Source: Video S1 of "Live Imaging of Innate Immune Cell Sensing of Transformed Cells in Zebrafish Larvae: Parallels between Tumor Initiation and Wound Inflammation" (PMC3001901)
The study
The authors express oncogenes in skin cells of living zebrafish larvae and film fluorescent innate immune cells in the same animals by confocal microscopy.

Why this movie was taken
It compares oncogene-expressing pigment cells with a control. Three panels side by side. A and B are the same sequence from the flank skin of a 5-dpf larva, with (A) and without (B) the transmitted-light (DIC) channel. MPO:GFP (green) labels neutrophils. Red is mCherry, driven by the melanocyte promoter mitfa together with human HRAS G12V (V12RAS). The dark area in A is melanocyte pigment, which quenches much of the red signal. C is a control larva whose melanoblasts express mCherry alone, with the same green neutrophil label. A yellow arrowhead is added by the authors. The printed clock in A and B runs from 0 to about 47 min; C has its own clock, 0 to 64 min. The caption gives one frame per 90 s, which does not match the A/B clock. Scale bars are shown, but their printed value is hard to read.

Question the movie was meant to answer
How do neutrophils behave near V12RAS-expressing melanocytes, and near control cells expressing mCherry alone?

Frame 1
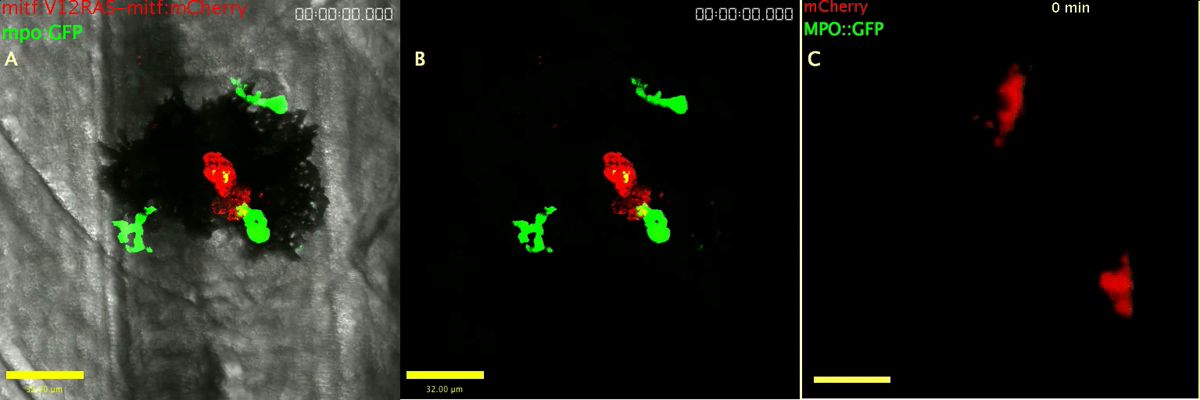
Neutrophils seem to be gathered at a melanocyte lineage clone carrying oncogenic RAS before filming starts. Neutrophils are fast, amoeboid leukocytes that normally crawl through tissue by pushing out actin-rich protrusions and contracting the rear. In wounded larvae, cues such as hydrogen peroxide and chemokines draw them in. V12RAS is locked in its GTP-bound, active state and keeps growth signalling on. The experiment asks whether so few altered cells, with no deliberate wound, also attract neutrophils, and whether mCherry expression alone does.

Three MPO:GFP neutrophils lie on or beside the pigmented area. One is stretched along its margin and one is branched at the opposite side, shapes typical of crawling or probing cells. The third is compact, and its tip overlaps a dim, granular mCherry-positive region, so it is probably touching the V12RAS cell, though cells stacked in depth could look the same. Small patches of GFP-channel signal within the brighter mCherry body could be neutrophil material or pigment-cell autofluorescence. Melanin hides much of the mCherry, so the V12RAS cell probably extends further than its signal.

In the control, two mCherry cells have no neutrophil nearby. One time point cannot separate recruitment from chance passage.

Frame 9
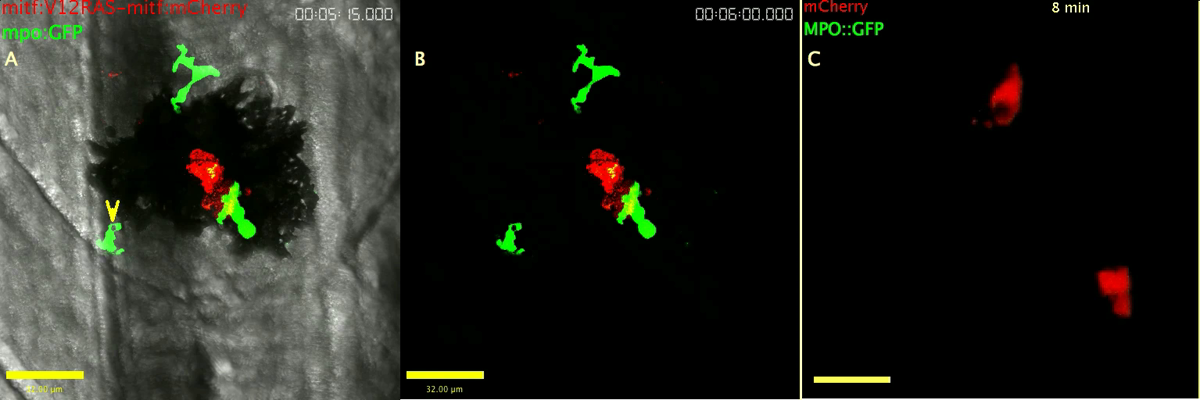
The neutrophils around the V12RAS cell are actively probing it, each in its own way. The one already touching the clone pushes its front further across the dim mCherry region and spreads there, roughly doubling the overlap, while its rear rounds up behind a narrow waist and hardly moves. That is a polarised cell with an advancing front and a trailing, probably myosin-contracted rear, held at the contact rather than passing through. Its growing overlap strengthens the case for contact, though stacking in depth remains possible.

The neutrophil at the margin crawls along the pigment edge, retracts its tail, then forks and extends one arm back to the edge, as if sampling competing directions. The arrowed neutrophil starts with a tip at the pigment edge, where the tip opens into a ring a few micrometres wide. The cell then draws in its branches and slides back slightly with the ring still on its melanocyte side. A closing phagocytic or drinking cup would look like this, but so would a curled ruffle; no mCherry is visible inside.

GFP-channel patches in the bright mCherry body keep their place, favouring autofluorescence or retained material over a crawling neutrophil.

No neutrophil appears near the control cells through 8 min, although the mCherry cells themselves change shape.

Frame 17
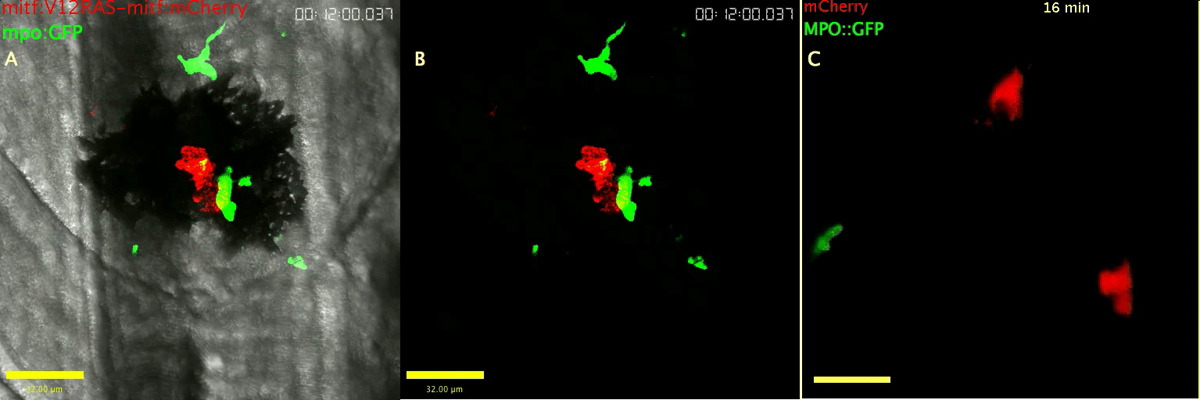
Neutrophils keep engaging the V12RAS clone, while one in the control passes by its mCherry cells. The contacting neutrophil draws its rounded rear up toward its front and becomes a compact body lying along the dim mCherry region, so it is held there rather than crawling through. It also sends a side arm away from the contact. The arm's tip now looks detached, either because its thin neck is too dim to see or because it has broken off.

The margin neutrophil withdraws one arm, extends another further along the pigment edge and shortens again, keeping a long tail: local patrolling.

The arrowed neutrophil draws back from the pigment edge, and a round unlabelled hole about 2 µm wide, probably its ring, now lies within its shrinking body until about 8 min. A vacuole holding swallowed fluid or debris would look like this, but nothing labels its contents. The visible part of the cell then jumps along below the melanocyte, appearing briefly as two pieces, and shrinks to a speck. It probably crawls partly outside the imaged depth, though fragmentation is possible. Signal appearing on the opposite flank while the speck persists suggests another neutrophil.

In the control, a neutrophil brightens into view at 10 min to one side of both mCherry cells. It crawls steadily away without touching either, consistent with ordinary patrol.

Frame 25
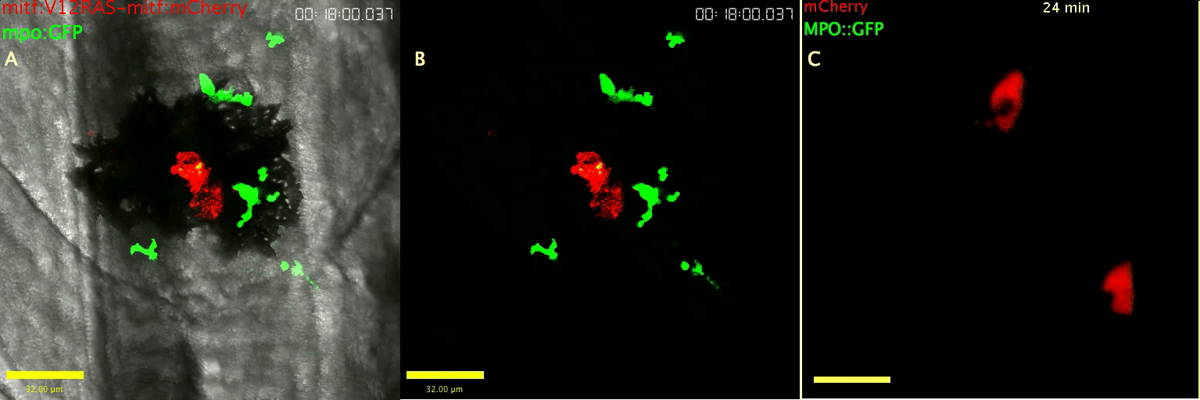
The contacting neutrophil reverses its polarity and leaves the V12RAS cell's visible mCherry region. Its side arm thickens into a new front while the body on the mCherry region shrinks. Contents apparently flow through a narrow neck, and by about 17 min only a short tail points back, which then retracts. The neck may mark a tight gap in the tissue, or simply the thinning waist of a cell changing direction. The arm's tip had therefore not broken off. The dim mCherry region reappears intact where the neutrophil had covered it and no clear mCherry leaves with the neutrophil, so engulfment is not evident. The neutrophil still lies over the pigment, so it may still touch the clone.

The margin neutrophil retracts its outward tail and extends a ragged protrusion along the pigment edge, re-engaging the melanocyte. Below the melanocyte the old speck vanishes, a patch appears about 14 µm further along its lower edge within a minute, and this grows into a branched cell that shifts partway back. Re-entry of the same neutrophil into the imaged depth is likely, but a second cell is possible. Another neutrophil brightens beyond the clone; a depth change could explain that as well as arrival.

In the control, the passing neutrophil has left the field by 17 min and none replaces it through 24 min.

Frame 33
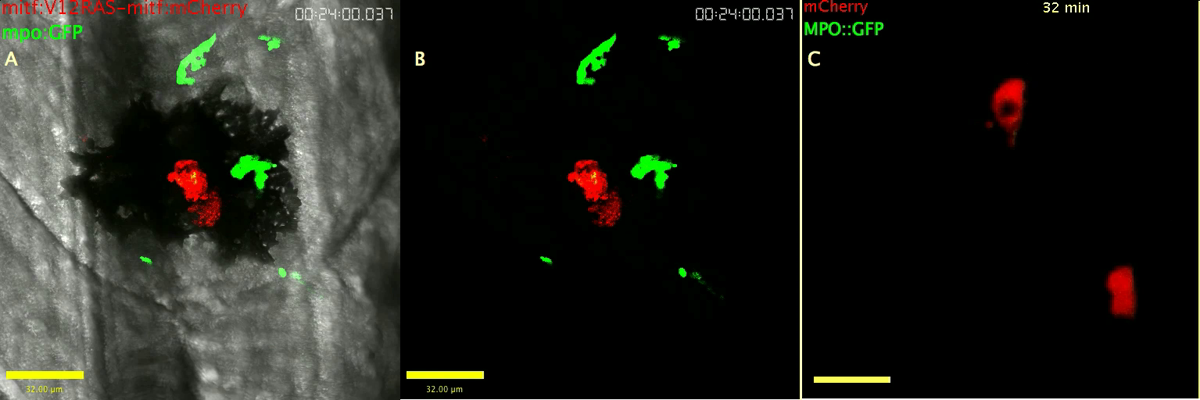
The neutrophil that left the visible mCherry region stays on the melanocyte and relocates across it, while the margin neutrophil disengages. The first withdraws its tail and rounds into a compact body as a separate-looking hooked piece grows nearby. By about 23 min the body has dwindled to a remnant and the hook has become a broad, branched cell. This reciprocal change again suggests contents flowing through a thin neck, perhaps squeezed by tissue or hidden by melanin, though two cells at different depths could mimic it. A lobe now points toward the brighter mCherry body without reaching it. Both mCherry regions persist, so engulfment is still not evident.

The margin neutrophil pulls its protrusion off the pigment edge, sends out thin exploratory branches, loops back, then elongates away from the clone. Engagement is therefore reversible. The neutrophil below shrinks to a speck again, probably slipping out of the imaged depth.

No neutrophil visits the control cells through 32 min.

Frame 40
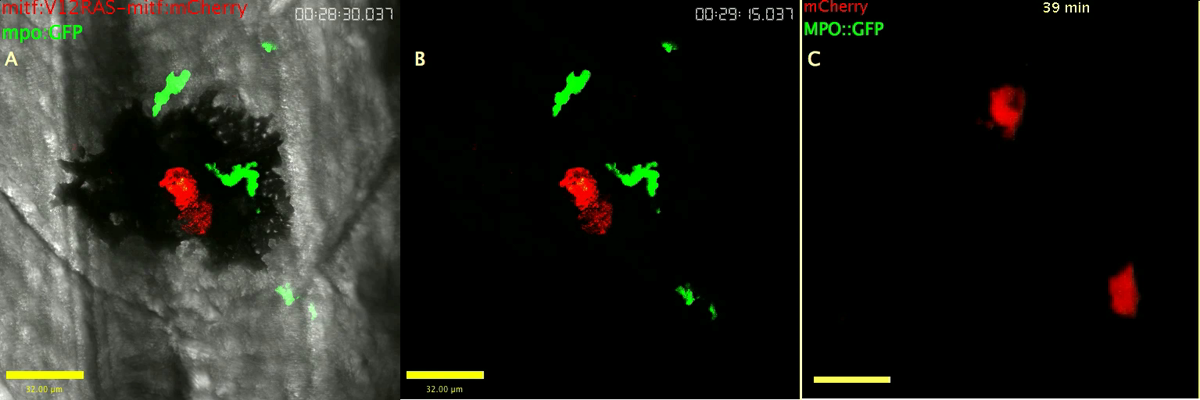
The margin neutrophil turns back to the V12RAS melanocyte, while the one lying over the pigment stays and probes. The margin cell's hooked end first closes into loops. From about 27 min it sends a thin process to the pigment edge, thickens along that path as its far end draws in, then shortens slightly with its tip still there. This looks like a new actin-driven front followed by rear contraction. It revises the last note: the elongation away from the clone was a brief excursion, suggesting that a local cue persists, though random turning could also bring it back.

The neutrophil over the pigment keeps its trailing lobe in place while its leading lobe buds, curls and finally extends a thin, ragged protrusion toward the brighter mCherry body, without visible contact. Both mCherry regions persist, so killing or engulfment is not evident.

The speck below vanishes, leaving its fate unresolved; the distant neutrophil beyond the margin fades and returns, consistent with depth changes. Control mCherry cells remain unvisited through 39 min, although one withdraws its tail and becomes more compact.

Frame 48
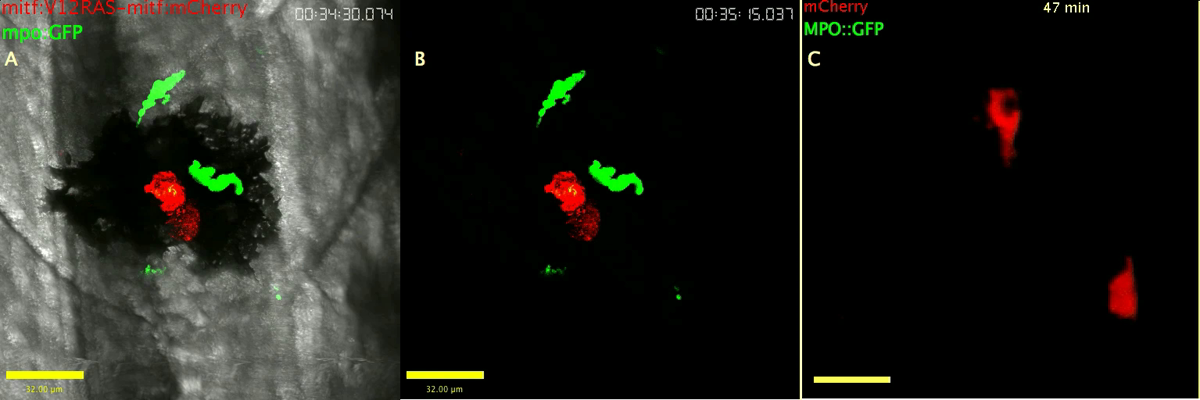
Two neutrophils keep engaging the V12RAS melanocyte through repeated cycles of protrusion and retraction. The one over the pigment pulls back its thin probe toward the brighter mCherry body by about 31.5 min. It then re-extends along nearly the same path and thickens as its side branches withdraw and its body shifts forward. This suggests a tentative probe has become a dominant, actin-driven front that the cell's contents flow into. The front stops about 5 µm short of visible mCherry, although quenching could hide a contact. Both mCherry regions persist.

The margin neutrophil leaves the pigment edge and bunches into a many-armed cell, then within about two minutes sends a beaded process back to within a few micrometres of the same spot. This return strengthens the case for a local cue or a preferred tissue path.

More distant neutrophils fade to specks, while patchy GFP appears at the lower pigment edge, probably a neutrophil entering the imaged depth. Small GFP-channel patches in the brighter mCherry body are now fainter and smaller than at the start. Control mCherry cells remain unvisited through 47 min, although one, which has shown a dark gap since early on, extends a process, so shape change alone does not attract neutrophils here.

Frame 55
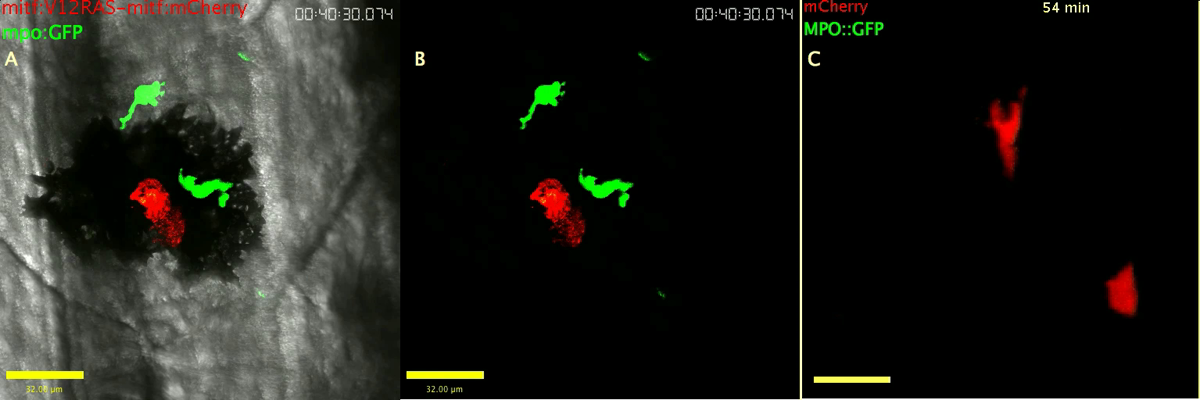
Both neutrophils stay at the V12RAS melanocyte, but the margin cell re-tests its edge while the one over the pigment holds its position. The margin neutrophil splits its process into two prongs, withdraws them by about 37.5 min and becomes a star with several short arms. Two arms then regrow toward the melanocyte, and by 40.5 min one has reached the pigment edge while the other has been retracted. Competing actin-rich fronts probably resolve into one. This further return favours a persistent local cue, though a preferred tissue path remains possible.

The neutrophil over the pigment puts out small knobs toward the brighter mCherry body, pulls them back without visible contact, and later forks at its opposite end. It seems to probe without committing to a direction. Both mCherry regions persist, so killing is not evident.

The patchy GFP at the lower edge disappears, so that cell probably only grazed the imaged depth.

The control cells remain unvisited through 54 min. One opens into a fork and lengthens an arm, so its earlier dark centre was probably a gap between arms.

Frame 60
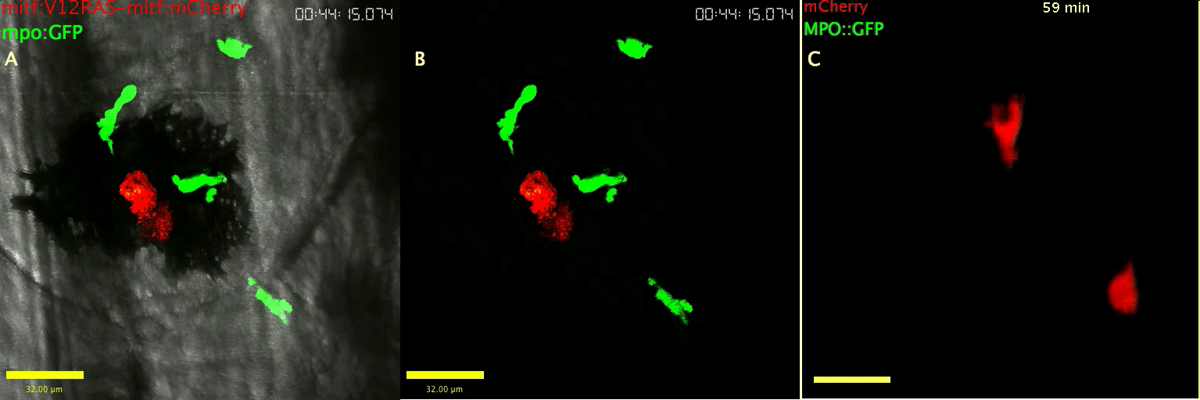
The margin neutrophil commits to one direction and crawls onto the V12RAS melanocyte. It first draws its probing arm into a broad body, by 42 min. It then stretches out at both ends, pulls in its side arm and becomes a single elongated cell with a rounded rear and a thin process reaching about 14 µm inside the pigment edge, further than on any earlier visit. About half the cell now lies over pigment. Its competing fronts have probably given way to one actin-rich front, with myosin contraction pulling up the rear. This further return again favours a local cue, without identifying it.

The neutrophil over the pigment withdraws its hooked tip and stays beside the brighter mCherry body, without visible contact. Both mCherry regions persist.

Two distant neutrophils expand from specks almost together at about 42.75 min, as the tissue shifts. A change in imaged depth explains this better than sudden recruitment. The lower one does point a tip toward the melanocyte.

Control cells remain unvisited through 59 min.

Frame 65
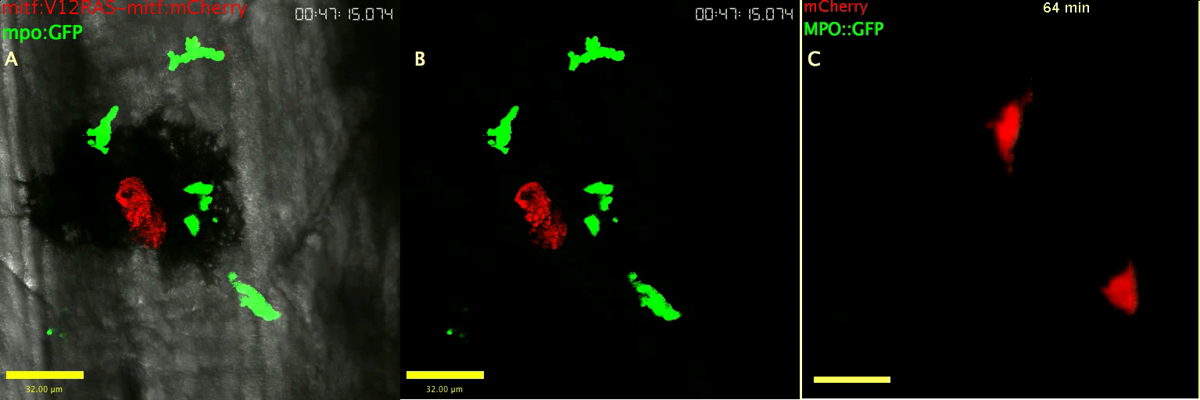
The neutrophils are still engaged with the V12RAS melanocyte as filming ends, but neither is seen to engulf it. The margin neutrophil follows its front onto the melanocyte and stays there. It exchanges its thin process for a broad, ragged, looping front, briefly sends fine arms inward at about 46.5 min, then shortens. By then about three quarters of the cell lies over pigment, against half at 44 min, although its front gains no further depth. Its rear has been drawn up behind an anchored front, which supports the previous note's reading of commitment.

The neutrophil over the pigment holds still until about 46.5 min. A rounded piece then appears beside the dim mCherry region and enlarges as the original body breaks into smaller patches. As before, contents probably flow through an unseen neck, though another cell, a depth change or fragmentation could look the same.

The last GFP-channel patches vanish from the brighter mCherry body, whose existing dark pit becomes more obvious. The mCherry itself dims by about 15% as the tissue shifts, so a change in imaged depth explains this more simply than damage or clearance.

Distant neutrophils extend, the lower one slightly toward the clone. The control cells remain unvisited through 64 min. Repeated engagement against one passing visit supports attraction to V12RAS cells, but one clone per condition cannot prove it or identify the cue.

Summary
Neutrophils patrol skin by pushing out actin-rich fronts and contracting their rears, and local cues can bias where they go. At 0 min three already lay on or beside the pigmented V12RAS melanocyte. One overlapped its dim mCherry region, spread there by 5 min, and lay along it at 12 min. By 18 min it had reversed polarity and left through a narrow neck, yet it stayed over the pigment until the end, probing to within about 3 µm of the brighter mCherry body near 37 min without visible contact. The margin neutrophil kept touching the pigment edge until about 23 min, then alternated between short excursions of a few micrometres and returns near 28, 35 and 40 min. From 44 min it moved onto the pigment and stayed. The third opened a ring at its tip and showed a round hole inside its body until about 8 min, then shifted along below the melanocyte and disappeared by about 25 min, probably through depth changes. Both mCherry regions persisted, so neither killing nor engulfment of the clone was evident. In the control, one neutrophil appeared at 10 min and was gone by 17 min, never touching the mCherry cells, which kept changing shape.

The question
Partly answered. Neutrophils near the V12RAS melanocyte lingered, probed and returned throughout 47 min (frames at 0, 12, 28.5, 40.5 and 47 min). One probably touched the clone from 0 to about 16 min, although overlap in depth could mimic contact. Near cells expressing mCherry alone, a single neutrophil passed (10–16 min on the control clock) and none remained at 39, 54 or 64 min. This contrast supports attraction or retention by V12RAS cells. In other zebrafish larvae, skin epithelial cells expressing the same RAS mutant also draw more neutrophils than cells expressing normal RAS (PMC4221567). Initial recruitment was not filmed, only one field per condition is shown, and local neutrophil density is unknown. The control cells are melanoblasts, so pigmentation or maturity could also contribute. The cue remains unidentified here.

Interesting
1. The margin neutrophil repeatedly returned to nearly the same pigment edge, its tip landing within a few micrometres of earlier contacts near 28, 35 and 40 min, before crossing there at 44 min. This could mean a persistent local cue or a favoured tissue path. I am confident of the returns, but not of the cause. Tracking many neutrophils while blocking hydrogen peroxide production or chemokine receptors, with matrix and neighbouring cells labelled, would separate these.

2. The neutrophil over the pigment twice seemed to shift its contents from one body to another through a thin or unseen neck (12–18 and 19–24 min), possibly again near 47 min. Its total visible area dipped but recovered to a similar size in the second case, which favours one cell. It may be squeezing through a tight gap. I am fairly sure of the first case and less sure of the others, since melanin or another cell could mislead. Membrane and nuclear labels in fast, deep stacks would test it.

3. GFP-channel patches within the brighter mCherry body shrank from about 27 min and were gone by about 46 min, as mCherry also dimmed and the tissue shifted. They might be retained neutrophil material or autofluorescence, and their final loss is probably a depth change. My confidence in any identity is low. Imaging V12RAS larvae without MPO:GFP, or photoconverting neutrophils beforehand, would distinguish them.

